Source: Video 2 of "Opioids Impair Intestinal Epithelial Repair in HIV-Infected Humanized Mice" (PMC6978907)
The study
The authors ask how opioids and HIV affect the gut lining, using HIV-infected humanized mice, patient tissue and cultured intestinal organoids. The organoids come from small-intestinal crypts of wild-type (WT) mice or Tg26 mice, which carry an HIV-1 transgene lacking gag and pol, with saline or morphine treatment (1 µM in culture, according to the methods).

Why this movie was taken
It is one of four live-imaging movies (Videos 1-4) of crypt organoids embedded in Matrigel and filmed in an IncuCyte for 5 days. The file has no descriptive caption and the frames have no group label, so which of the four groups (WT or Tg26, saline or morphine) this is remains unsure. Single panel, greyscale transmitted-light view, no fluorescent marker. The printed clock runs from day 0, 0:00 to day 5, 0:00; 32 frames, so roughly 4 h apart if evenly spaced. Field 1.00 x 1.00 mm; scale bar 200 µm.

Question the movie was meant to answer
How do the size and shape of the crypt organoids in this group change, if at all, over 5 days in culture?

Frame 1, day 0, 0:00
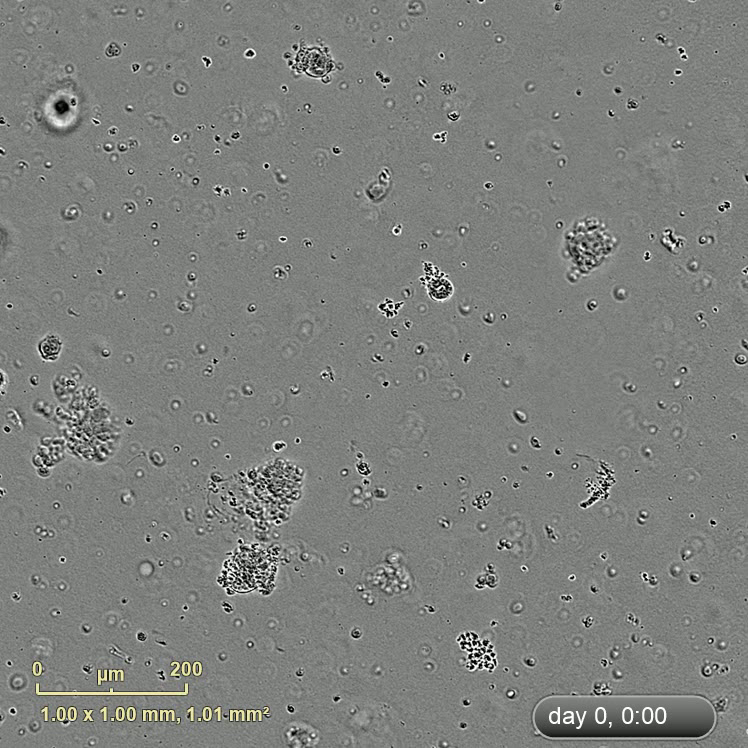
Small-intestinal crypts are the stem-cell units of the gut lining. Lgr5-positive stem cells sit at the base among Paneth cells, which supply Wnt, Notch and EGF-family signals, and their daughters normally divide and differentiate as they move toward the villus. In Matrigel, which stands in for the basement membrane, an isolated crypt typically seals into a sphere around a lumen, then buds new crypt-like domains where Paneth cells arise. Growth over five days therefore tests whether the stem-cell niche is working. The study asks whether morphine, the HIV transgene or both impair it; which condition this well represents is unknown.

At the start, the culture holds a mixed crypt preparation with no budded organoid. A few compact bodies about 30-45 µm wide, including one near the centre and one at the left edge, already have a smooth, rounded border, suggesting cells held together as a closed epithelium. The central one still carries a tail of loose, granular cells, probably dying or being shed. Larger clumps, about 70-90 µm, are ragged and granular without a clear lumen; they could be damaged crypts or aggregated debris. Scattered single cells and fragments probably come from the isolation, and most probably lack the contacts needed to survive.

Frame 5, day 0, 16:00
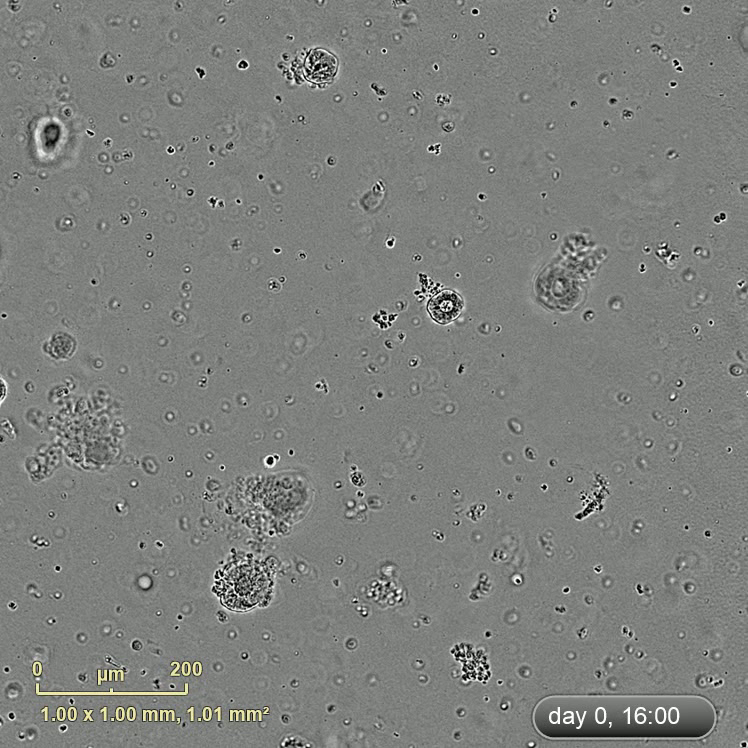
Surviving crypt fragments are rounding up into closed epithelial cysts and separating from their dying cells. The central body widens from about 37 to 49 µm and gains a bright centre inside a smooth rim, probably a lumen opening, while its granular tail stays outside. The ragged clump to its right sorts by about 8 h into a rounded part and a loose granular cap, and by 16 h the rounded part shows a central ring. Smooth borders also emerge from the uppermost cluster and, partially, from the two lower-left clumps, so I correct my earlier reading: several ragged clumps contain viable epithelium.

In other epithelia, junction sealing and actomyosin tension round up the sheet, and ion transport draws fluid into the lumen; the same is probable here. Early enlargement may therefore reflect swelling as well as division. Scattered single cells show no clear growth, consistent with a need for niche contact. No buds have formed.

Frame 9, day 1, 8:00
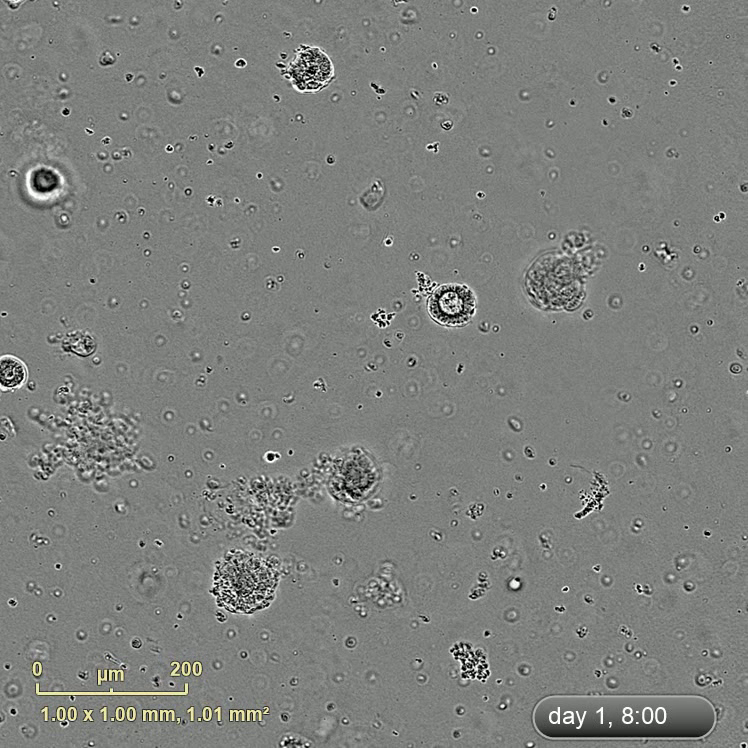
The cysts now diverge: some expand around a lumen, while others lose their smooth outline. The central cyst widens from about 49 to 64 µm as its bright centre enlarges to about 30 µm inside a thick wall. By 4:00-8:00 that wall shows radial striations, which suggest columnar cells, and the lumen holds its first dark granules, probably shed cells. Fluid secretion plus growth would fit; division is not resolved. A smooth cyst also moves into view at the left edge.

Two cysts leave their debris. One lower-left cyst travels roughly 90 µm away in 16 h, and the slightly out-of-plane sphere at upper left moves about 65 µm in a different direction, trailing granular material. Nearby particles hold still and the directions differ, so neither stage drift nor common settling explains both. Cell traction on the matrix is likely, local slippage through soft gel is possible; chicken gut organoids also move through Matrigel (PMC6514079).

The right-hand body grows but loses its distinct central ring in the last 4 h, and the uppermost cyst becomes granular. Lumen collapse, cell shedding or a focus shift could explain either. A small cyst at left turns irregular and trails fragments. The large far-left clump loosens without forming a closed epithelium, so its viability is doubtful. Still no buds.

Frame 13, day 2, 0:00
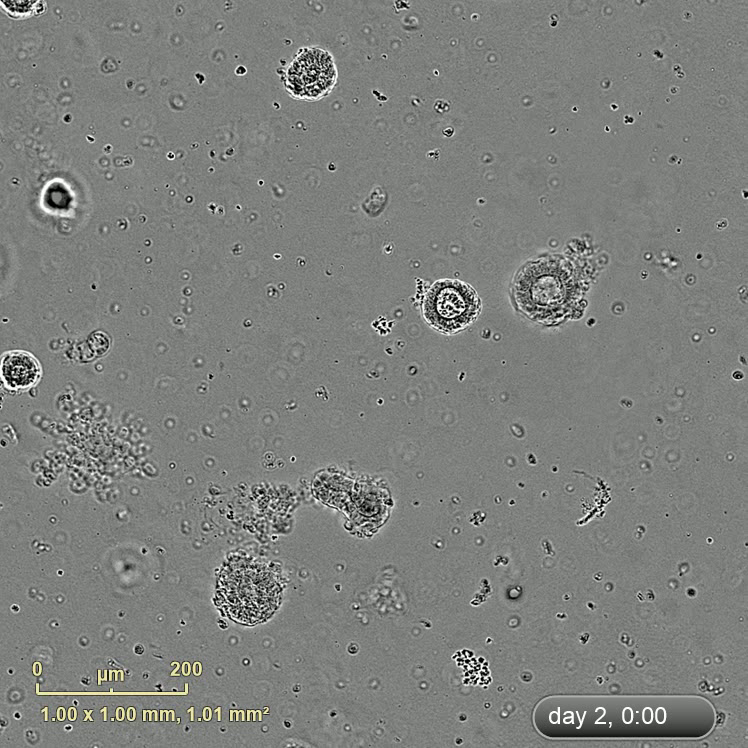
The surviving epithelia keep growing and holding fluid. The central cyst widens from about 64 to 79 µm, and dark granules accumulate further in its lumen, probably cells shed inward; in other intestinal organoids dead cells collect there because the apical side faces inward. The right-hand body shows its central ring again by 12:00 and reaches about 100 µm, so its earlier blurring was not a lasting loss of the lumen.

The left-edge cyst turns angular at 12:00, then rounds up by 16:00 and grows to about 55 µm. It does not clearly shrink while angular, so local contraction of its wall explains this at least as well as a brief leak. The uppermost cyst regains a smoother edge, and the small left body forms rounded, clear-walled compartments from 16:00, so neither was simply failing.

The cyst that had travelled becomes two-lobed from about 16:00. This could be a first bud, but fusion with adjoining cells or a fold is equally possible. The far-left clump and scattered single cells show no growth, consistent with lost viability.

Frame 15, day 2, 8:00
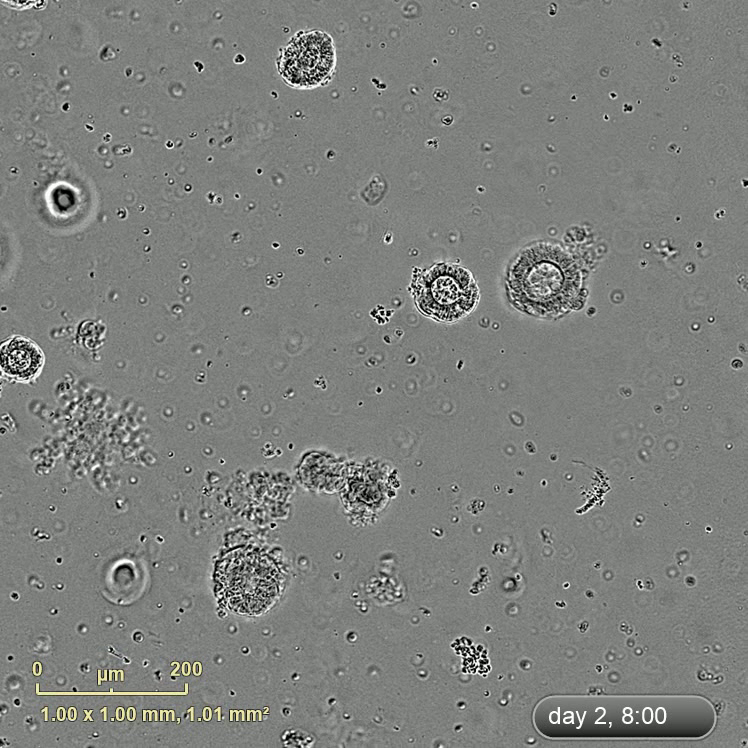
The established cysts are now building epithelium more than adding fluid. The central cyst widens from about 79 to 85 µm while its granule-filled lumen stays near 40 µm, so the growth lies in its wall. Radial striations there and in the right-hand body (now about 105 µm, with a sharper lumen) suggest tall columnar cells lined up around an apical surface. Division or cell elongation could thicken the wall; nuclei are not resolved. The central cyst's outline is slightly uneven, but this is not yet a bud.

The left-edge cyst shows a clearer central ring, probably its lumen, and the large lower-left clump gains a smoother wall beneath a granular cap.

The two-lobed body fares worse: its lobes move apart, the waist narrows, and the right lobe turns ragged between 4:00 and 8:00. That favours weakly joined epithelia with cell shedding over a first bud. The small left body loses its rounded compartments, so its earlier recovery was not lasting.

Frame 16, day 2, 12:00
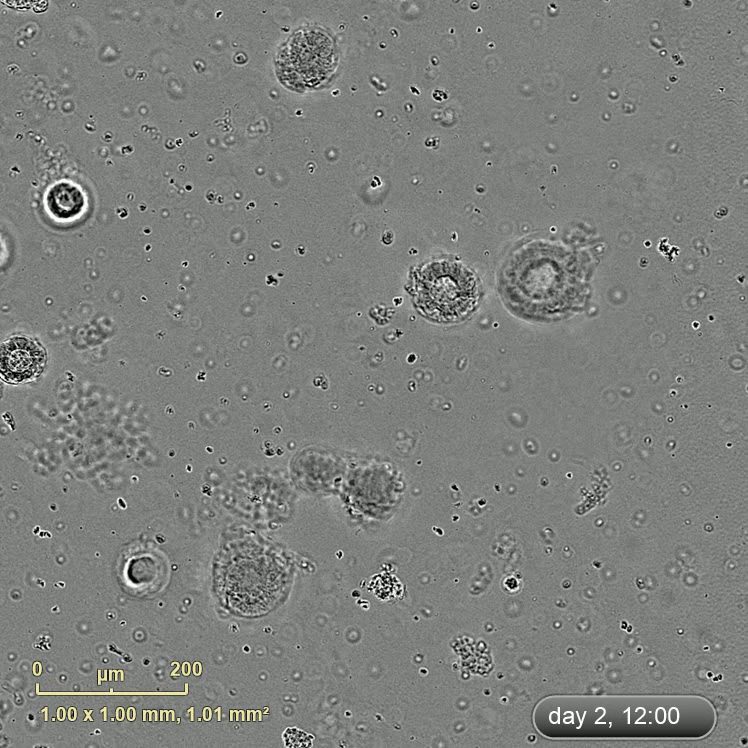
The epithelia continue modest growth as closed cysts, with no clear new bud. The left-edge cyst gives the firmest evidence: it gains about 2-4 µm, and its wall now shows radial divisions around a granule-filled centre. This suggests columnar cells whose apical sides face a lumen collecting shed material, as in the central cyst.

The central cyst widens to roughly 95 µm. The right-hand and large lower-left bodies also look broader, but they blur while a round upper-left cyst sharpens. A change in focal depth therefore probably exaggerates their growth, and the fainter right-hand lumen is not evidence of collapse. The upper-left body shows a thick dark wall around a paler centre, consistent with another closed epithelium.

The two lobes stay in contact and the right one looks less ragged, so my earlier reading of cell shedding there is less secure. The far-left clump still forms no enclosing epithelium.

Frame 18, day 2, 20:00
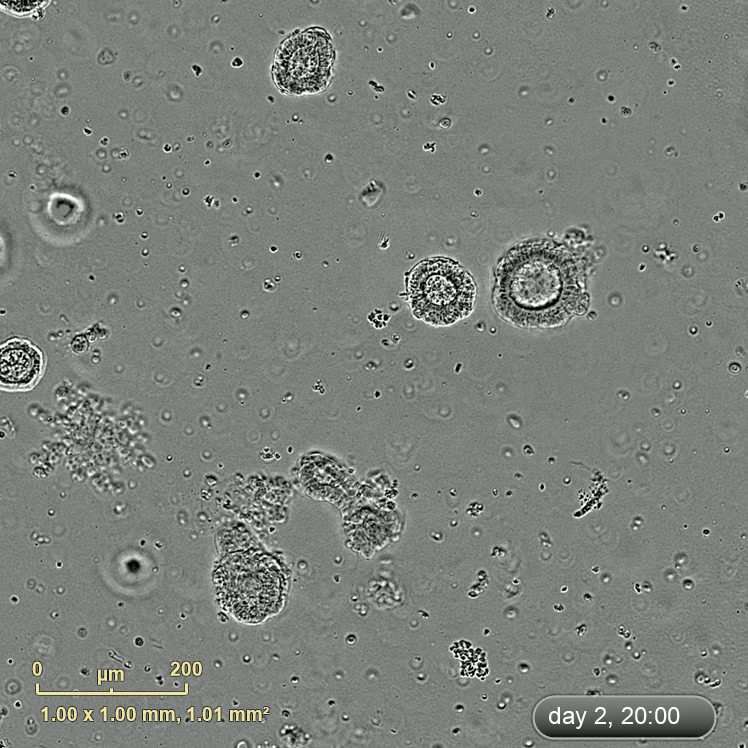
The best-formed organoids now look like true columnar epithelium around open lumens, but none has clearly budded. The right-hand organoid's lumen has widened from just under 50 µm to 65-70 µm while its body grew only from about 105 to 117 µm since its last sharp view at 8:00, and radial cell borders show in its wall. Fluid secretion that stretches and slightly thins the epithelium would fit. The central cyst holds at about 95 µm in sharp focus, so its earlier widening was largely real. Dark granules in its lumen are consistent with continued inward shedding.

The uppermost cyst now shows a paler interior, probably a lumen. In the two-lobed body, the left lobe has a clearer wall and elongated pale centre, whereas the right one is ragged with loose rounded cells, reviving the shedding interpretation. The small lobe on the large lower-left organoid could be a bud or an attached fragment.

The upper-left sphere blurs again because it lies outside the focal plane; the wall it showed when sharp at 12:00 therefore remains good evidence of a cyst.

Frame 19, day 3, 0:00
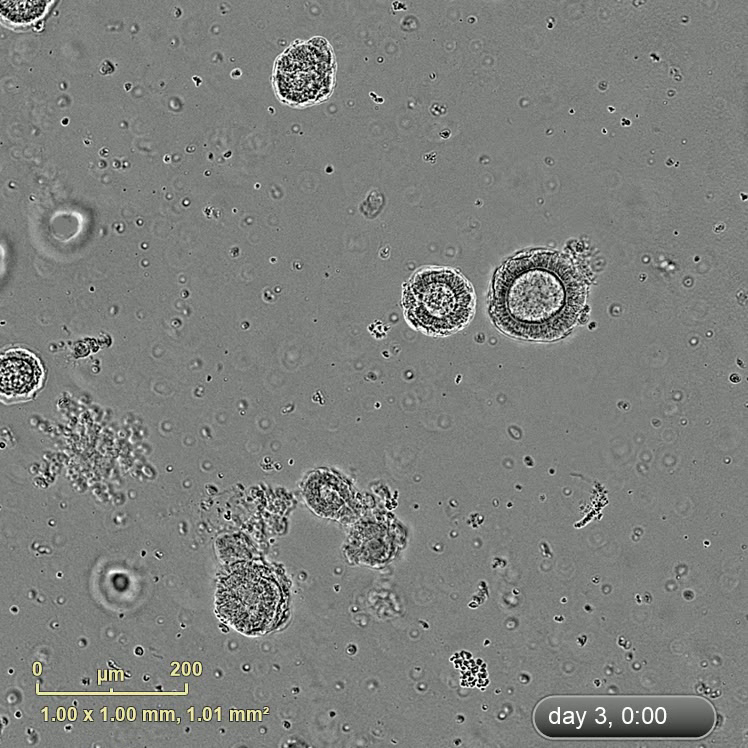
The best-formed organoids keep maturing as closed, polarized epithelia, with only slight growth and no definite bud. The right-hand organoid shows this best: closely packed radial cell borders now run around most of its wall, and a sharp, continuous apical boundary encloses the lumen. Its lumen widens from roughly 68 to 75 µm and the body from about 117 to 123 µm, while the wall stays about 25 µm thick. Since it fills without obvious thinning, cell addition has probably kept pace with fluid secretion, though sharper focus may account for part of the gain.

The central cyst hardly grows, but its lumen edge becomes uneven and the columnar wall looks interrupted on one side. Local thinning, inward shedding or early bud patterning could cause this; its outline stays round.

The uppermost organoid bears a small knob, either a bud or an attached cell. In the two-lobed body, the left lobe's pale centre is rounder, consistent with an intact lumen, while the right remains ragged.

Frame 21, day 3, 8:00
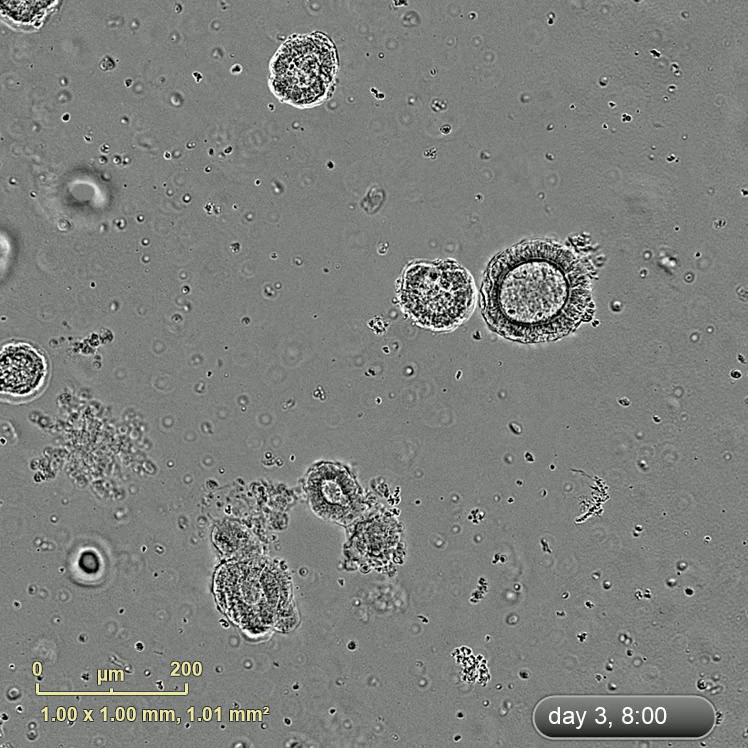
The right-hand organoid is expanding steadily by filling its lumen while its columnar wall stays intact. The lumen widens from about 75 to 79 and then 88 µm, and body height rises from about 124 to 138 µm. The wall remains roughly 25 µm thick, so cell addition probably keeps pace with stretching by fluid secretion. Small dark bodies inside the apical edge may be shed cells.

The central organoid widens to about 107 µm but loses its distinct lumen ring, becoming coarsely granular with a shallow notch in its outline and dark granules beneath it. Shed cells packing the lumen, wall folding or a tilted optical section could explain this. Its gap with its neighbour narrows to a few micrometres, without fusion.

The left lobe of the two-lobed body now shows a thick radial wall around an open lumen; the right stays ragged. The large lower-left organoid gains a paler centre, a bulge at its lower margin and, from 4:00, a smooth-edged lobe emerging from under its flank; both are possible buds, the second also possibly a hidden cyst. The uppermost organoid's knob flattens into a broader contour, making it less convincing as a bud.

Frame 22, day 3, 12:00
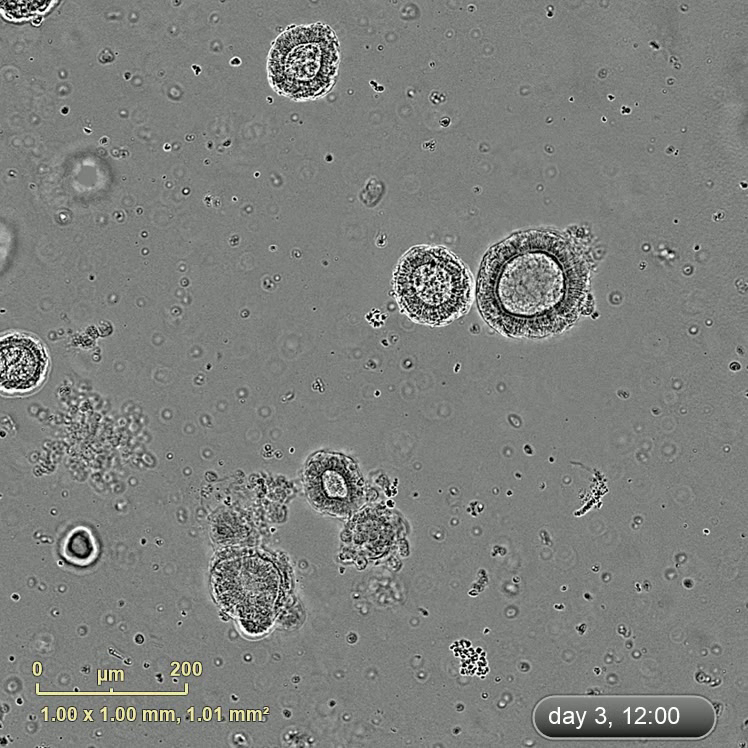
The organoids remain closed columnar epithelia, and the right-hand one now seems to add wall rather than lumen. Its body grows from about 138 to 148 µm in height while the lumen stays near 85-88 µm, so the wall thickens from roughly 26 to 30 µm. Cell division or taller cells would fit, with slower fluid filling.

The central organoid is round again, about 109 µm across, with radial cell borders around a granule-filled lumen. Its notch and lost ring at 8:00 were therefore probably a different optical section, not a collapse. The uppermost organoid also reveals a thick wall and pale lumen, and its knob is no longer distinct. Several bodies sharpen together, so focus contributes.

The large lower-left organoid gives the best bud candidate so far: its lower bulge becomes a narrow, rounded, densely granular protrusion. Paneth cells could supply such granules, but packed dying cells could look similar. The ragged right lobe bears loose rounded cells, consistent with continued shedding.

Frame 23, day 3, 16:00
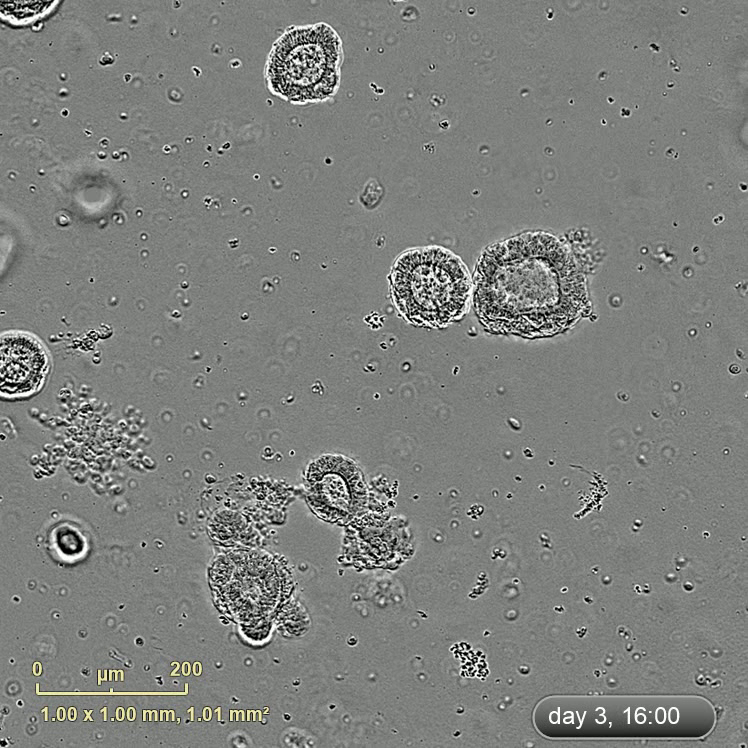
The right-hand organoid's epithelium is changing shape rather than expanding. Its round lumen shrinks from about 86-88 µm to roughly 83 by 71 µm and turns angular, while body height stays near 145 µm. The wall looks thicker in places and the apical border becomes uneven. Partial fluid loss, actomyosin contraction or early folding could cause this, and folding can precede budding. A shifted optical section is also possible, so I would not call it collapse or a bud.

Other organoids still grow. The left lobe of the two-lobed body lengthens from about 89 to 97 µm as its granule-filled lumen enlarges, with radial cell borders consistent with a working columnar epithelium. The uppermost organoid widens slightly to about 102 µm and becomes more angular. The central one stays near 109 µm and now abuts its neighbour, with no shared lumen.

The lower-left protrusion persists and reaches several micrometres farther, keeping it the best bud candidate. The lobe on the flank beside it grows but looks ragged and granular, so it could be a bud, a small cyst or an attached group of cells.

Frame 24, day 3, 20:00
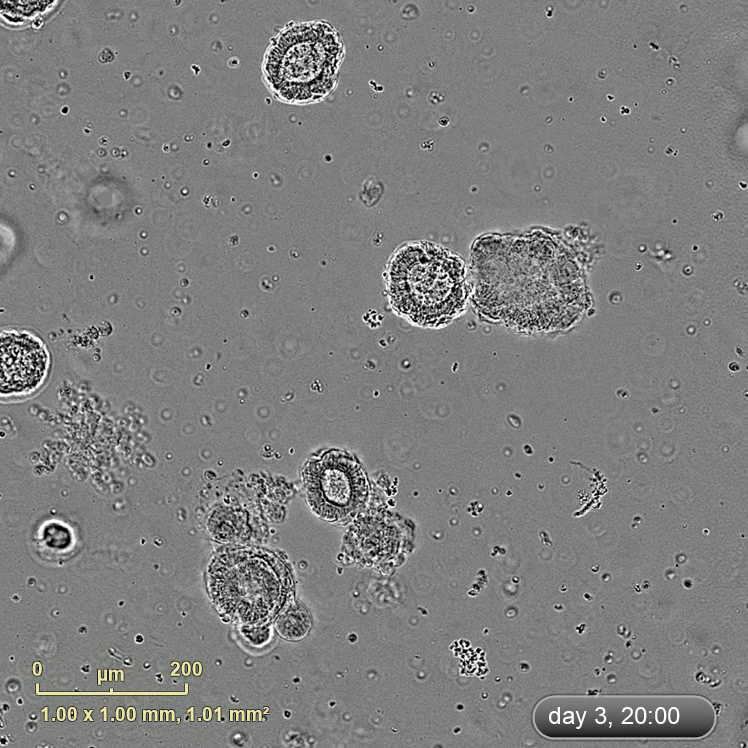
The epithelia are still growing, mostly by building wall, and the strongest evidence has moved to the left lobe of the two-lobed body. It enlarges from about 81 by 95 to 89 by 102 µm while its lumen stays near 40 by 50 µm, so the columnar wall thickens. A continuous dark apical border now surrounds the lumen, consistent with good polarity. Division, taller cells or both could supply the wall.

The right-hand organoid widens by several micrometres and its outline becomes boxy and shallowly lobed, but its lumen ring disappears. Folding or partial fluid loss would fit; so would an optical section nearer its surface, since it has lost and regained this ring before. I would not call this collapse or budding yet.

Beside the lower-left bud candidate, the flank lobe again has a smooth, round border about 50 µm wide, so it is an organized epithelium: a second bud or a small adjoining cyst. Neither protrusion has visible continuity with the main lumen.

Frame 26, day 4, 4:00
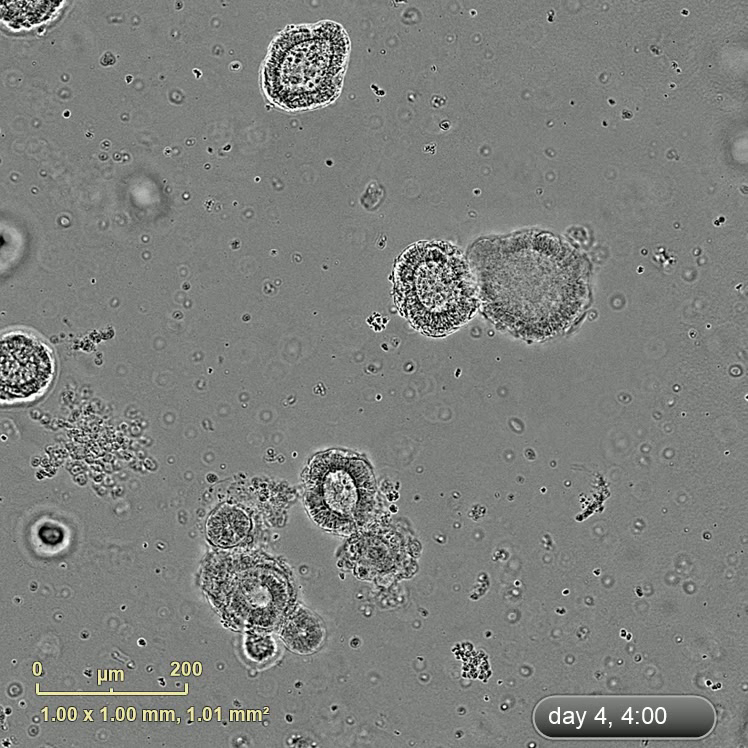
The organoids are now growing in both wall and lumen, and the epithelium is starting to lose its roundness. The uppermost one shows this best: its long axis grows from about 125 to 140 µm, its width only from about 110 to 115 µm, and one corner bulges beside a shallow notch while its granule-filled lumen widens. This could be early budding or uneven stretching; the lumen does not clearly extend into the corner. The central organoid lengthens from about 115 to 129 µm while keeping a thick columnar wall, in which a dark granular patch persists on one side; Paneth cells or dying cells could supply it. In the left lobe of the two-lobed body, the lumen grows from about 40 by 50 to 47 by 61 µm within an intact wall, consistent with fluid secretion alongside cell addition.

The right-hand organoid's radial wall reappears at 0:00 around a broad pale lumen roughly 90 by 115 µm, blurring again by 4:00. It had therefore not collapsed, and its body is rounder, although one shoulder still faces the central organoid. The lower-left protrusion extends and its neighbour reaches about 60 µm, but their rounded outlines and narrow contacts leave attached cysts as likely as buds. The ragged right lobe now shows a faint central ring, so it probably retains some organized epithelium despite the loose cells around it.

